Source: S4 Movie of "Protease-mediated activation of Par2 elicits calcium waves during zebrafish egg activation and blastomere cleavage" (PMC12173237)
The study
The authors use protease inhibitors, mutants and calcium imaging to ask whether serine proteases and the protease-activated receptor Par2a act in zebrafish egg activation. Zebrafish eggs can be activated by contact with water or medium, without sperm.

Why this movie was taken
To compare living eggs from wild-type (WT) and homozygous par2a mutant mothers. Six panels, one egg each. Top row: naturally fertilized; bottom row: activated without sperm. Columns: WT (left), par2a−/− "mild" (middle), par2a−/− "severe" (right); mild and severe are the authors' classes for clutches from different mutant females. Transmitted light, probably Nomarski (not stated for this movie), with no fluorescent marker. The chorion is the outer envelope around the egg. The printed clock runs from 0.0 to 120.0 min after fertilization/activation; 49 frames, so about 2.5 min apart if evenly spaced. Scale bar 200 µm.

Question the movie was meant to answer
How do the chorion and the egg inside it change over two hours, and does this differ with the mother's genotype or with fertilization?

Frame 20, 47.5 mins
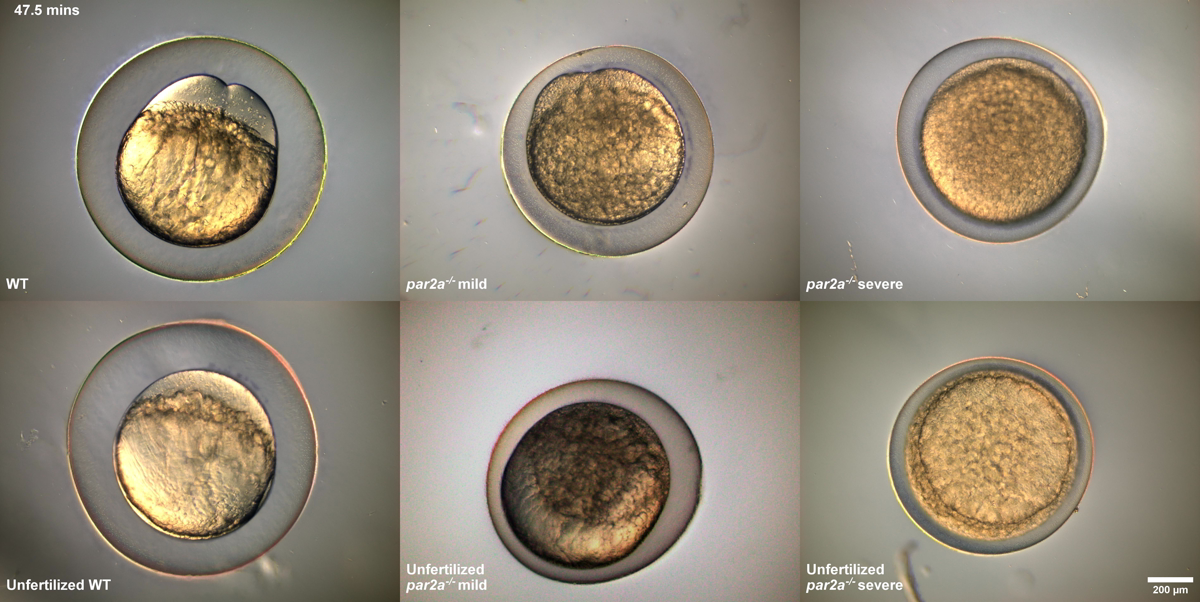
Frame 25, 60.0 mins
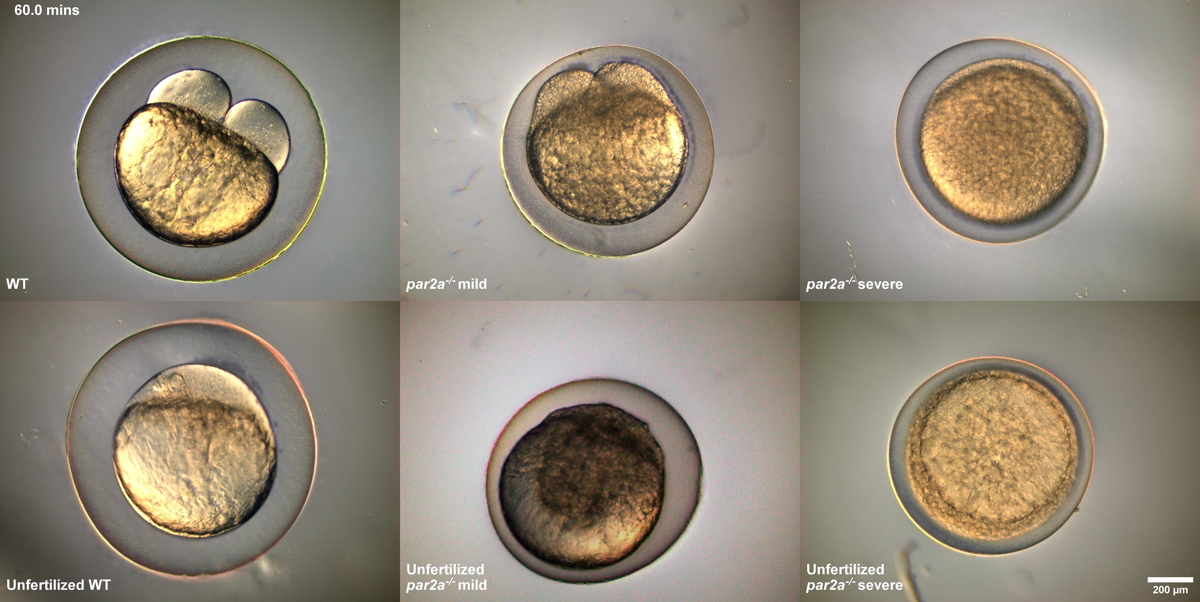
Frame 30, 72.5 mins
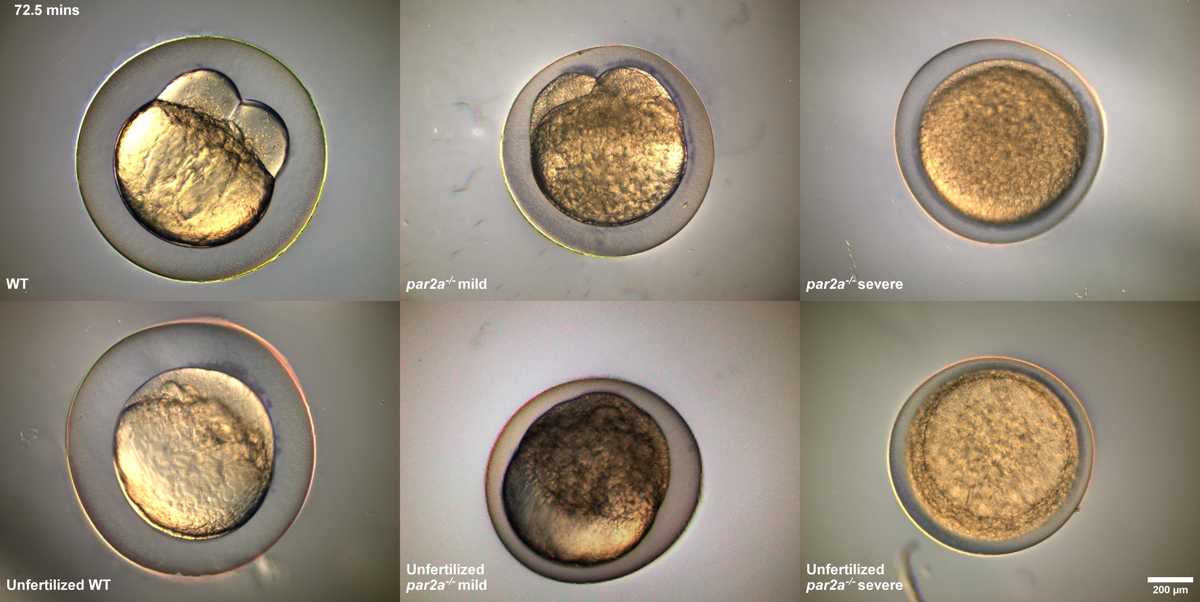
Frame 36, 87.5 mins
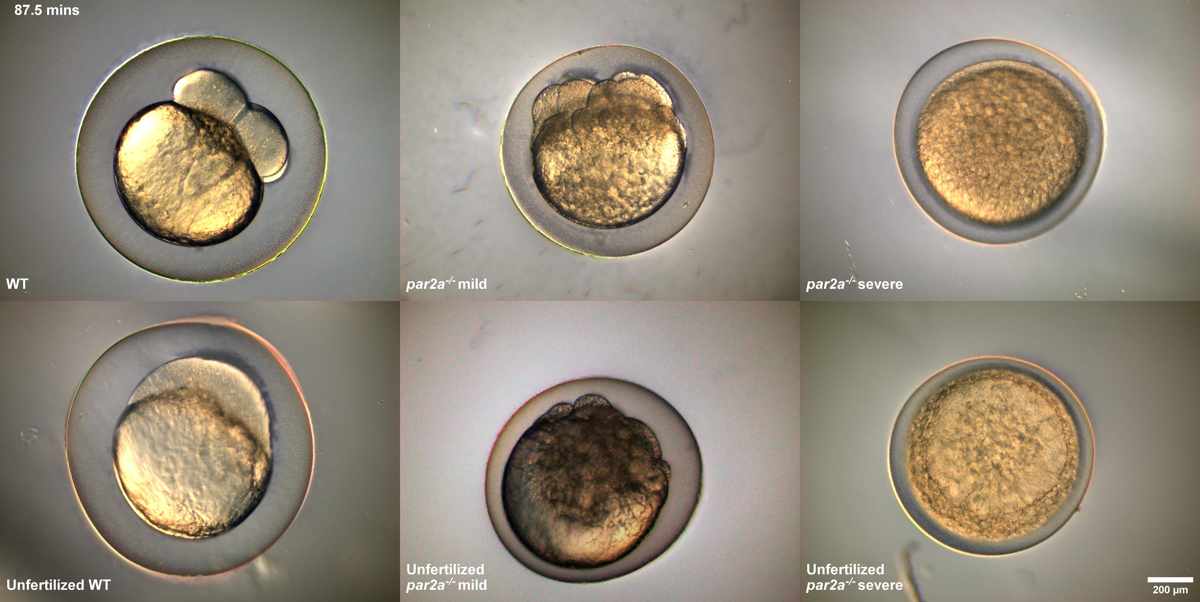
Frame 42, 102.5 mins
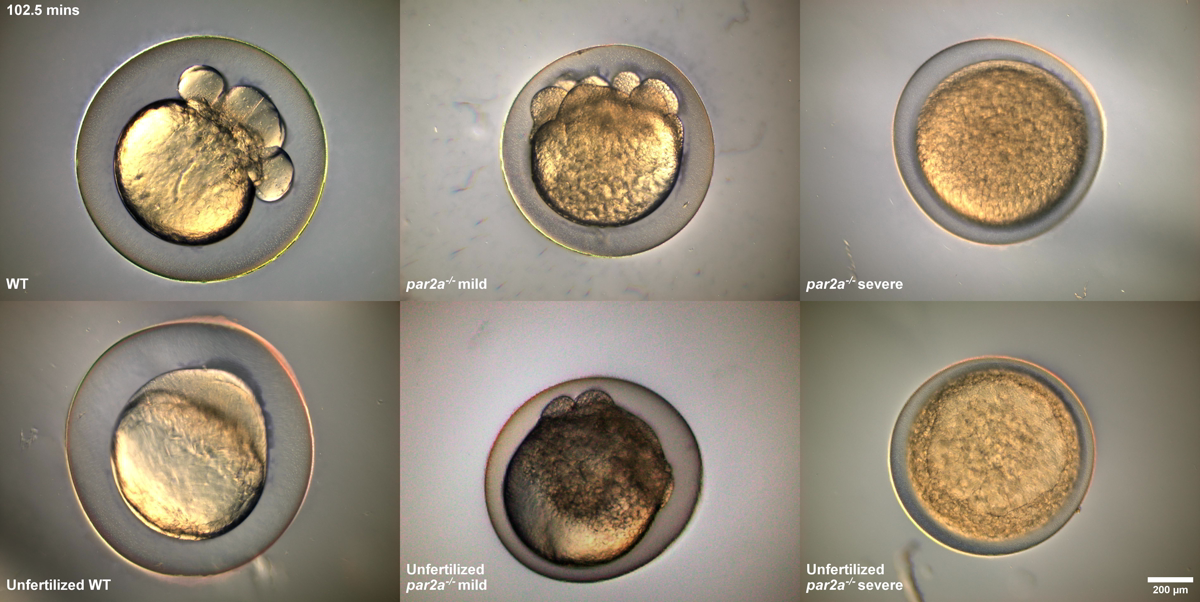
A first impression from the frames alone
Sperm-free egg cycles its yolk border about every 20-25 min and makes one transient furrow. Seen: globules push into the disc at about 47-52, 67-72, 92-97 and again from about 110 min, with calmer intervals between. A notch forms at 75 min, deepens to 77.5-80 and disappears by 87.5. Established: egg cell-cycle oscillators can run without nuclei or sperm in other species. Inference: a maternal CDK1 rhythm drives cortical or bulk actomyosin contraction, and furrow stabilization fails without a sperm-derived spindle.

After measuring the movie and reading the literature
Sperm-free fish egg makes a vanishing cleft
In one wild-type zebrafish egg activated without sperm, the border between yolk and clear cytoplasm repeatedly looks rough then smooth over two hours and one clear surface cleft forms and vanishes, but the rhythm in this egg alone is not statistically secure.

What goes against the claim comes first. In the only wild-type sperm-free egg, border texture has a best period of 23 min, but this does not beat correlated noise (p=0.315); a higher box (p=0.047) fails correction for the eight traces tested, and the vegetal-yolk control is not clean (p=0.065). A fertilized mild-mutant egg that does cleave also misses significance (p=0.066), so the measure is weak in both directions.

By eye the pattern is clear, though not scored blind. In 1 of 1 sperm-free wild-type egg, the boundary between clear cap and yolk is smooth near 40, 62, 84 and 107 min and lumpy between. The first-cycle globule cluster lingers until about 75 min, so the 60-65 min calm is incomplete. A border trace agrees until about 100 min, then loses lock.

The cleft is real in this egg. It appears at 75 min, reaches 4 px (about 18 um) at 80 min at a fixed surface angle, and is nearly gone by 87.5. A dip at 97.5-100 min and a fold line at 102.5-105 suggest a second attempt, but this was seen only by eye, the detector missed it, and tilt could produce the line.

Neighbours help somewhat. The same texture box gives 22 min in the fertilized wild-type egg (p=0.001), and 29 min in the sperm-free mild mutant (p=0.002); severe eggs, without a cap, are near flat. So the rhythm is significant in 1 of 2 cap-forming sperm-free eggs, and a vanishing cleft occurs in 1 of 2: the mild egg's bulges persist.

The likeliest reading, about 65%, is that a maternal cell-cycle clock keeps running without sperm and periodically changes the mechanics of the cytoplasm. The clock, CDK1, actomyosin and the missing sperm-derived spindle are all untested here; no reporter, inhibitor or other long sperm-free movie exists in these files. Irregular yolk streaming and tilt remain the main rivals.

Fig 2A and S4B show a sperm-free wild-type egg, apparently a different one, unfurrowed at 30, 60 and 90 min, outside the cleft's window. The text and reviewer-response passages read mention no cycling. The nearest opened paper, PMC10284390, links Cdk1 and bulk actin to ooplasm-yolk segregation in maturing zebrafish oocytes. What is left as new is a visible repeat and one transient cleft in a single sperm-free egg: a plausible new case of a known kind, needing many immobilized eggs.

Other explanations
(1) Irregular yolk streaming or degeneration with no clock, about 17%: the WT trace alone does not exclude it (p=0.315). Against it: repeated recovery of a smooth border and a second sperm-free egg with a significant rhythm. (2) Egg tilt or roll bringing different border regions into view, about 12%: the disc axis does tilt progressively to the right, and tilt was not corrected. Against it: tilt is one-way, roughness returns, and the cleft indents the outline at a fixed angle. It may explain the 102.5 min fold line. (3) Accidental fertilization with failed cytokinesis, about 4%: not excluded in the pixels; the egg forms no cells in 120 min. (4) Focus, lighting or splicing, about 2%: background does not oscillate and severe eggs are flat. A leftover female nucleus or sperm-independent spindle setting the cleft is compatible with the best explanation and untested.

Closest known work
Nearest opened: PMC10284390 (passages). Same: zebrafish, CyclinB/Cdk1 tied to bulk actin and to ooplasm-yolk segregation; it attributes similar control in fertilized eggs to Shamipour 2019 (Cell, not found in the search, not read). Different: maturing oocytes, no repeated cycles or clefts after sperm-free activation in the passages read. Left as new: only the visible repeat and one transient cleft in one sperm-free WT egg. Also opened in passages: PMC12916326 (abstract), cell-cycle-dependent cytoplasm stiffness and furrow stability and regression in fertilized zebrafish; PMC12979205, cell-cycle-timed partitioning in zebrafish; PMC13640693, bulk actomyosin flows in medaka and extract; PMC2686166, furrowless double mutants could not be told from normal unfertilized eggs; PMC5498032, myosin-1 and furrow maintenance. Seen as abstract only: PMC5636809, Cdk1-guided surface waves in starfish oocytes. Recalled, not verified: cell-cycle rhythms without sperm or nuclei in frog and sea urchin eggs, and pseudo-cleavage of unfertilized fish eggs.

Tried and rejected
Otsu masks missed the disc in fertilized WT; aspect ratios dropped for all eggs. First outline tracer failed. Second outline was clipped at 111.5 px, so disc height was not used, and its notch detector gave false hits at frames 1, 3, 28 and 35. Border trace loses lock after 102.5 min. Whole-panel frame differences showed no clear rhythm. WT sperm-free border periodicity failed its noise test (p=0.315), the upper-disc result (p=0.047) fails correction, and the vegetal control was not clean (p=0.065); fertilized mild, a cleaving egg, also missed significance (p=0.066), so the method has limited power. Not run: tilt-corrected border tracking, blind scoring, other sperm-free eggs (no long movie), CDK/myosin tests (no data).

